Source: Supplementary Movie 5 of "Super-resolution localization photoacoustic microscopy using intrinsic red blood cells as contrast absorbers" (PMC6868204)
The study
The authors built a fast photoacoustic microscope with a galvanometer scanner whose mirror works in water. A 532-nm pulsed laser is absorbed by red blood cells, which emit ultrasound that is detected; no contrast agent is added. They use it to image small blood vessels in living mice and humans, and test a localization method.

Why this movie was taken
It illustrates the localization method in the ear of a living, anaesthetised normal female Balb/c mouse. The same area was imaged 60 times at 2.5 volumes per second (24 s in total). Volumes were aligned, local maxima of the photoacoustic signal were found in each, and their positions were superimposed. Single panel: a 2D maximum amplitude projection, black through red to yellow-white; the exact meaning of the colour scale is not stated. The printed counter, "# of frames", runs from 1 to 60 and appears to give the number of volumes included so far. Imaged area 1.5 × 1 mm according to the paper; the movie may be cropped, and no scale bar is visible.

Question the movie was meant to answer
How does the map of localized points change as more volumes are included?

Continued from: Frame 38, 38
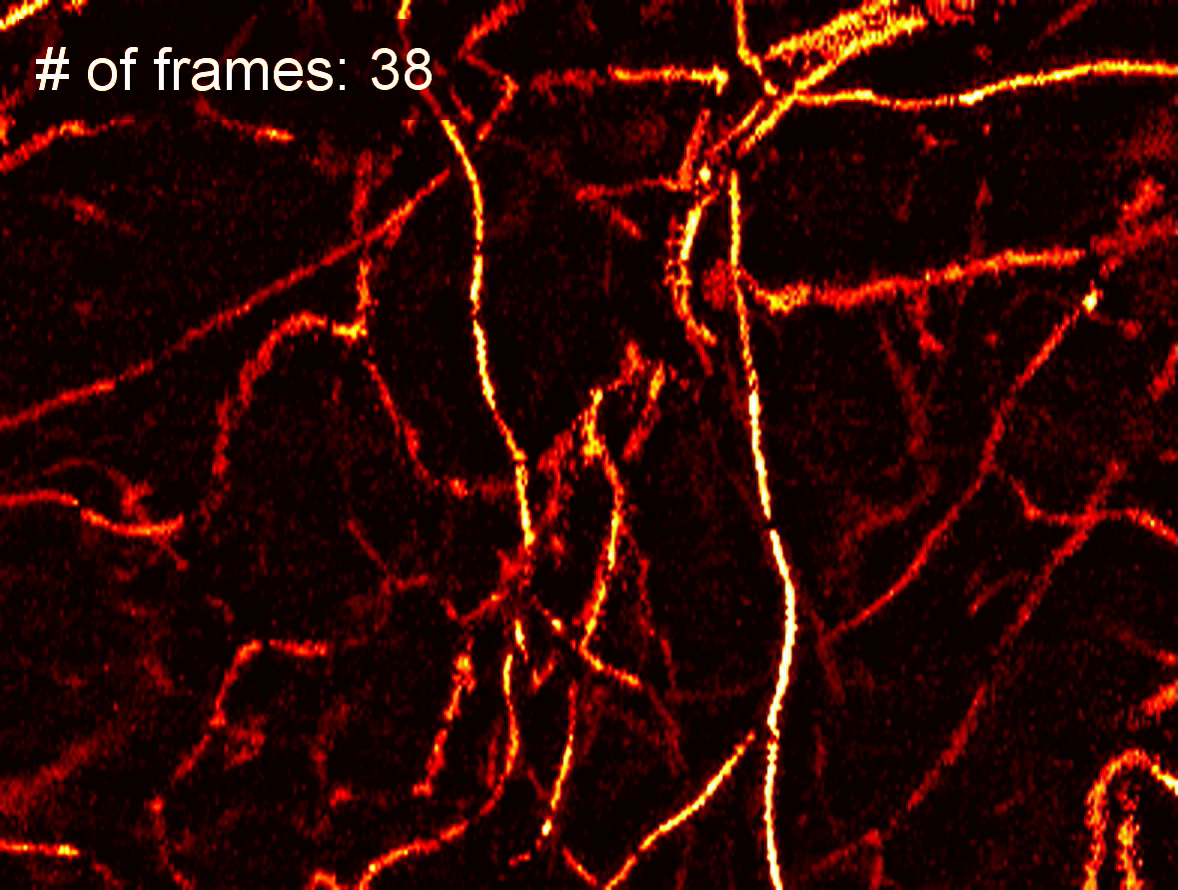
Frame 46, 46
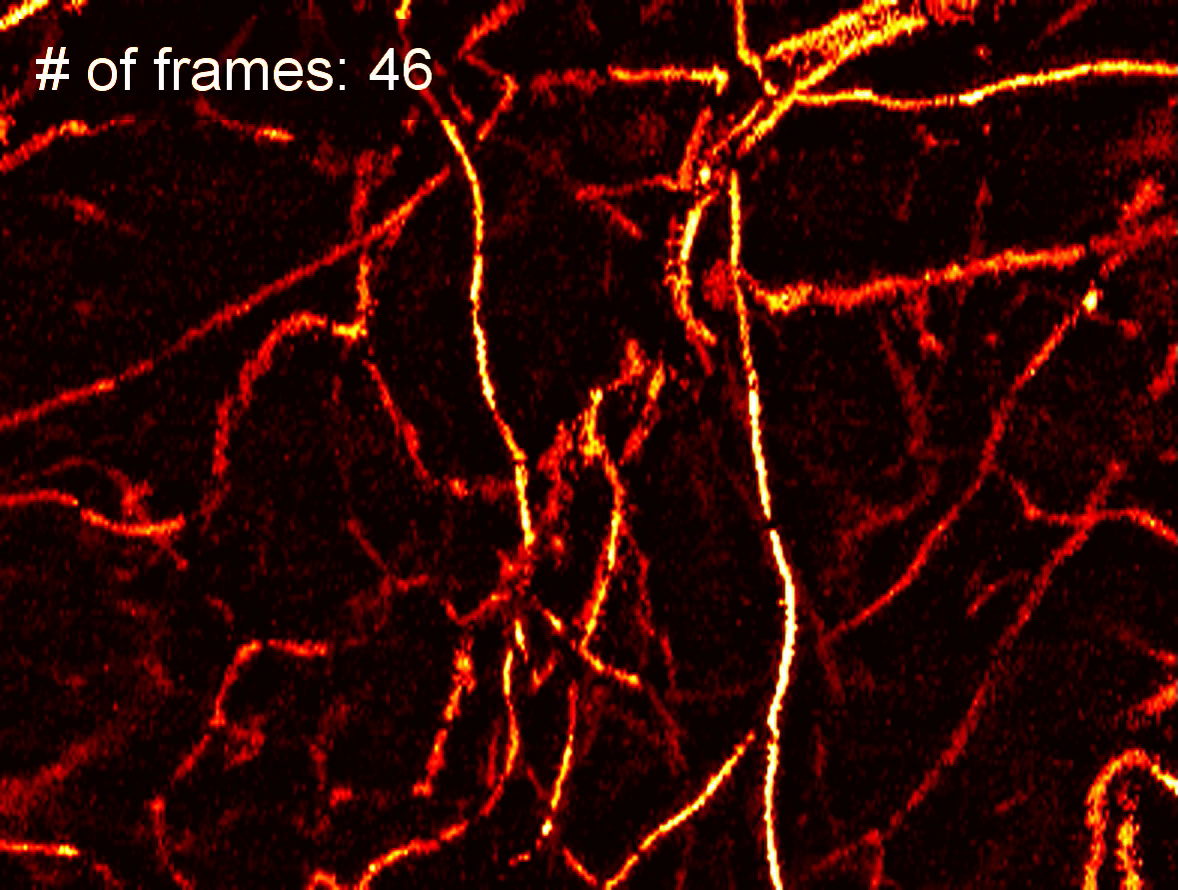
Red cells probably kept running through the capillaries already mapped, and a further 3.2 s of sampling revealed no clearly new vessel. This supports the earlier view that most routes detectably perfused during the recording had already been found.

The gains are local. The clearest is in the tangle beside the upper bend of the kinked vessel, where a single volume, the fortieth, added a patch of peaks; red cells there may arrive irregularly, though one slightly misaligned volume would look similar. The long, faint oblique capillary toward the hairpin side is more continuous in its lower half, and the bright spot's oblique capillary has gained peaks a little farther along its length. Both probably carry widely spaced red cells or lie deeper, where signal is weak.

The dim break low in the nearer long vessel and the notch in the farther one remain, although a second, narrow gap just below that break has shrunk. The rungs across the short curved vessel also remain. Moving and stalled cells would now leave much the same map, so these features favour fixed causes, such as vessel depth, lumen geometry or scanning, without proving them.

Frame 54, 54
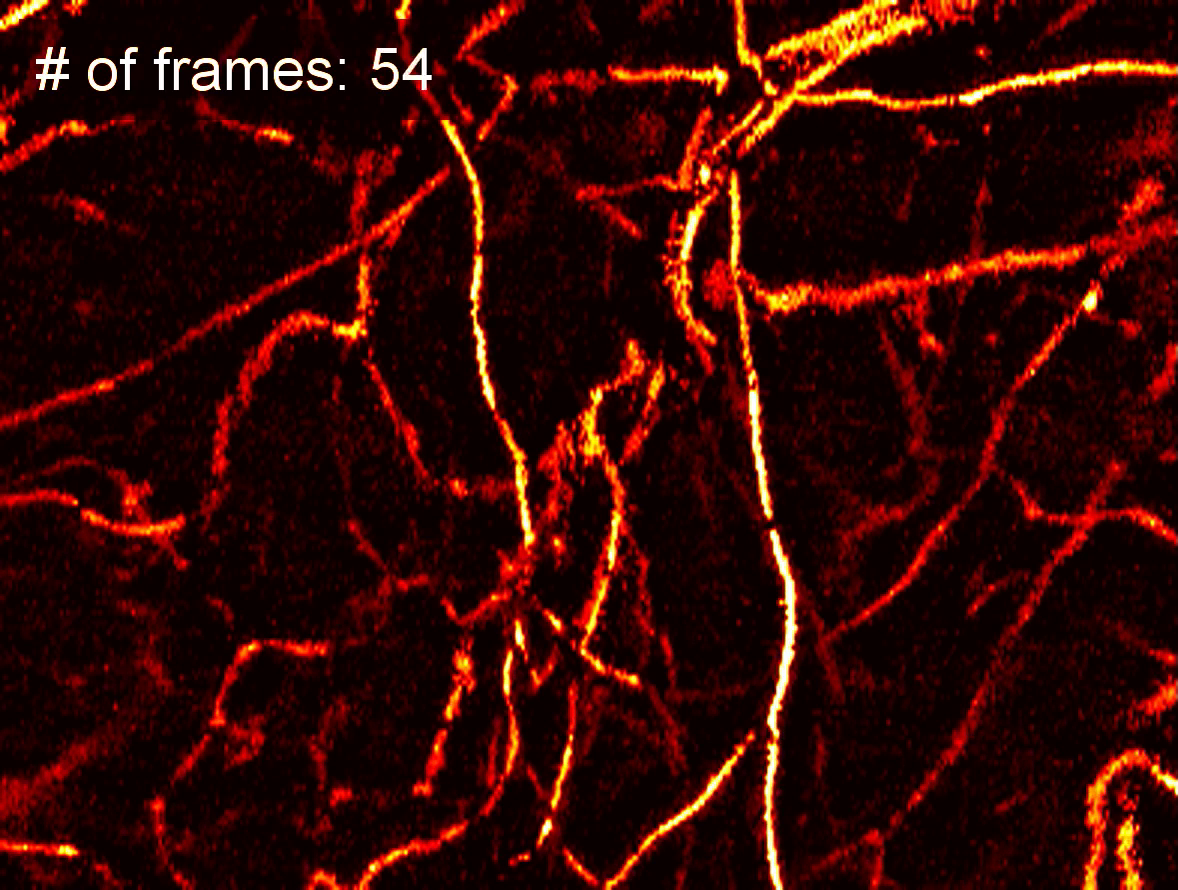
Red cells went on adding peaks along vessels already mapped, and these further 3.2 s revealed no new vessel. The map did still change: signal along the mapped vessels rose by about 5%, nearly as much as in the preceding interval. A small dark gap in the nearer long vessel, just above where the curved capillary reaches it, has closed, and so has a short gap in the angled capillary farther out. The tangle beside the kinked vessel has gained more peaks. Red cells were therefore still giving peaks in lumen that earlier volumes had missed.

The detectable routes look almost completely found, but their fill is not finished. Capillaries that carried no red cells during the recording, or that lie too deep to give a clear peak, could still be missing.

This near-plateau says little about flow itself: moving red cells resampling filled paths and stalled cells repeating old positions would give nearly the same map. The low break in the nearer long vessel and the notch in the farther one persist, again favouring fixed causes over chance red-cell spacing. The rungs on the short curved vessel have become denser.

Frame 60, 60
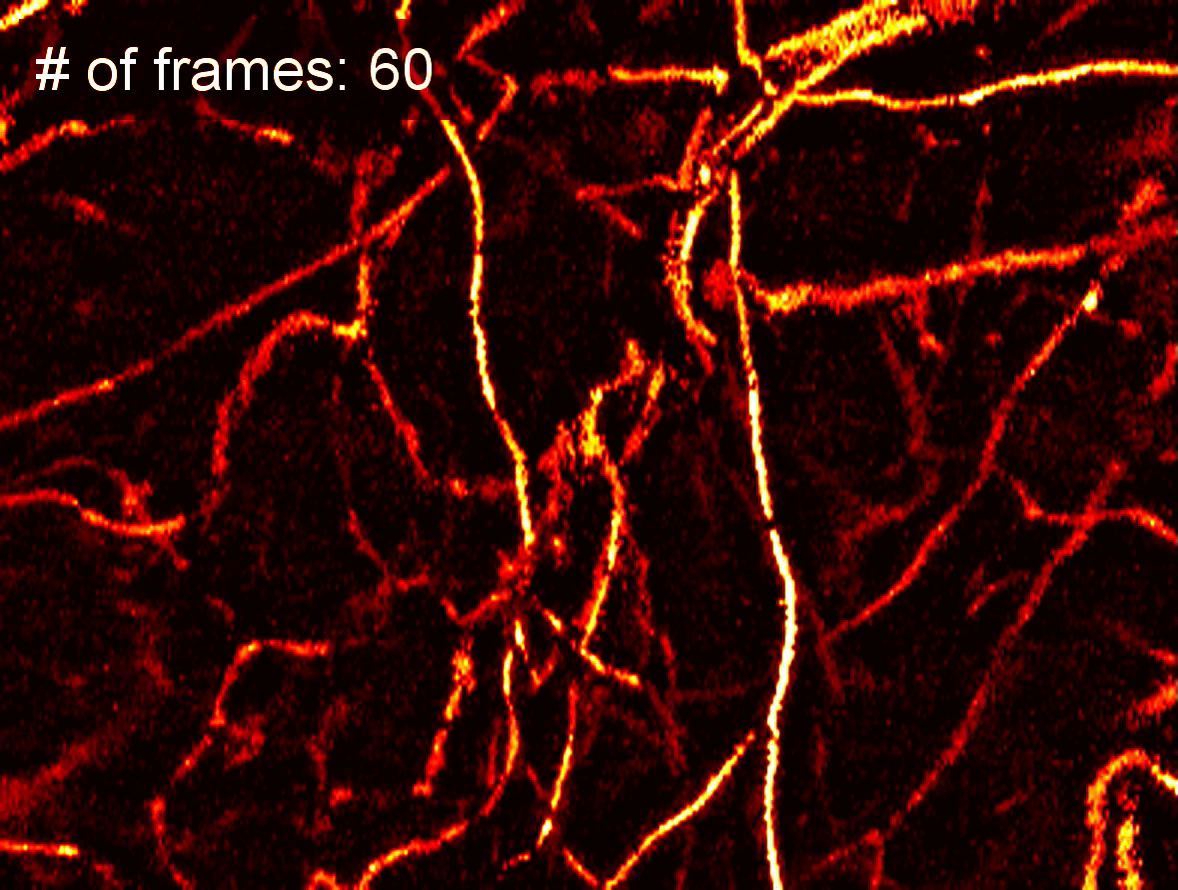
Red cells still filled a few faint stretches of the ear's capillary bed during these last 2.4 s, although no new vessel appears. The short tail at the lower tip of the segment below the kinked vessel gained a bead at its far end and became slightly longer, and the thin oblique path outside the nearer long vessel extended a little. Elsewhere the signal along mapped vessels rose only about 2%. Both long vessels, the broad transverse branch and the dim oblique capillaries keep their courses.

Across all 60 volumes, densely supplied vessels became nearly continuous within the first several, whereas thin capillaries needed tens of volumes, probably because red cells passed through them sparsely or gave weak signals from depth. Earlier beads keep their brightness as points are added, so a rare late passage would still stand out. The scarcity of new peaks in blank places is therefore real: detectable routes are nearly, but not fully, sampled.

The notch in the farther long vessel, the low break in the nearer one and the rungs persist to the end. Chance red-cell spacing is therefore an unlikely cause, but this projection cannot separate vessel depth and geometry from scanning effects.

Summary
The mouse ear's vessels guide red cells along fixed paths. Their haemoglobin absorbs the laser pulses, so each volume samples where red cells give a peak, and flow should shift those positions between volumes. At volume 1, the two long vessels and several branches were only beaded. By volume 7 (nominally 2.4 s) the better-supplied vessels were nearly continuous. By volume 22 (8.4 s), dimmer capillaries had joined into what looks like a mesh, including the curved path to the nearer long vessel. Between volumes 23 and 28, a stretch below the kinked vessel that had stayed nearly blank filled within about 2 s.

After volume 30 no clearly new vessel appeared, but small gaps kept closing. Even in the last six volumes, a short tail below the kinked vessel and a thin path outside the nearer long vessel became slightly longer, so sampling was not fully saturated. The vessels did not grow; the record of red-cell positions did. Flow itself was never tracked.

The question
As volumes are added, the map changes from sparse beads to continuous vessels, with rapidly diminishing returns. About 240 and 310 peaks landed in blank places in the second and third volumes, about 190 in all of volumes 15 to 22, 96 in 23 to 30, and only 12 to 27 in each eight-volume interval from then to volume 54. Well-filled vessels needed only several volumes; faint ones needed tens. The broad transverse branch became a dense band about twice as wide as the long vessels. Unaligned haze stayed far dimmer than the vessels but rose proportionally more, much of it in a few volumes (3, 20, 25 and 26), so adding volumes also adds noise or very weak peaks.

The movie answers this clearly as a trend. Beads already drawn keep their brightness, so the display scale does not drift. Late volumes leave few marks on filled paths, so the display probably keeps the strongest peak rather than counting visits; brightness is not a number of red cells. How many volumes suffice is answered only partly: resolution is not shown, and undetected vessels cannot be excluded.

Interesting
1. The stretch below the kinked vessel changed little over volumes 14 to 22, then filled with strong peaks in volumes 23 to 28. This could mean a group of red cells entering, perhaps after uneven splitting at a branch point. In mouse retina, capillaries carry about 100 red cells per second on average, with a range from 0 to about 400 (PMC8842443), so several seconds with few peaks would be a long gap for a flowing capillary. The paper's unaccumulated ear movie also shows part of a thin capillary fading and returning between volumes. Confidence is moderate, because volumes 25 and 26 gave extra peaks elsewhere too. Faster line scans with labelled red cells would test it.

2. A bright spot on the oblique capillary was there at volume 1, reached the top of the scale by volume 21 and kept spreading slightly. A bend in depth, a crossing or a briefly held cell could give such strong peaks. I am confident of the spot but not of its cause, and the map cannot show how often peaks fell there. Depth-resolved data and unaccumulated volumes would test this.

3. The short curved vessel and hairpin limb show paired lines or broad bands, unlike the narrow long vessels. They may have wider lumens, with peaks distributed off-centre, or be closely paired vessels. Confidence is low, since peaks fall on a sampling grid and the rungs lie along it, which suggests a scanning contribution. A plasma dye with two-photon imaging could measure the lumen; repeating the scan with its axis rotated would test for artefact.

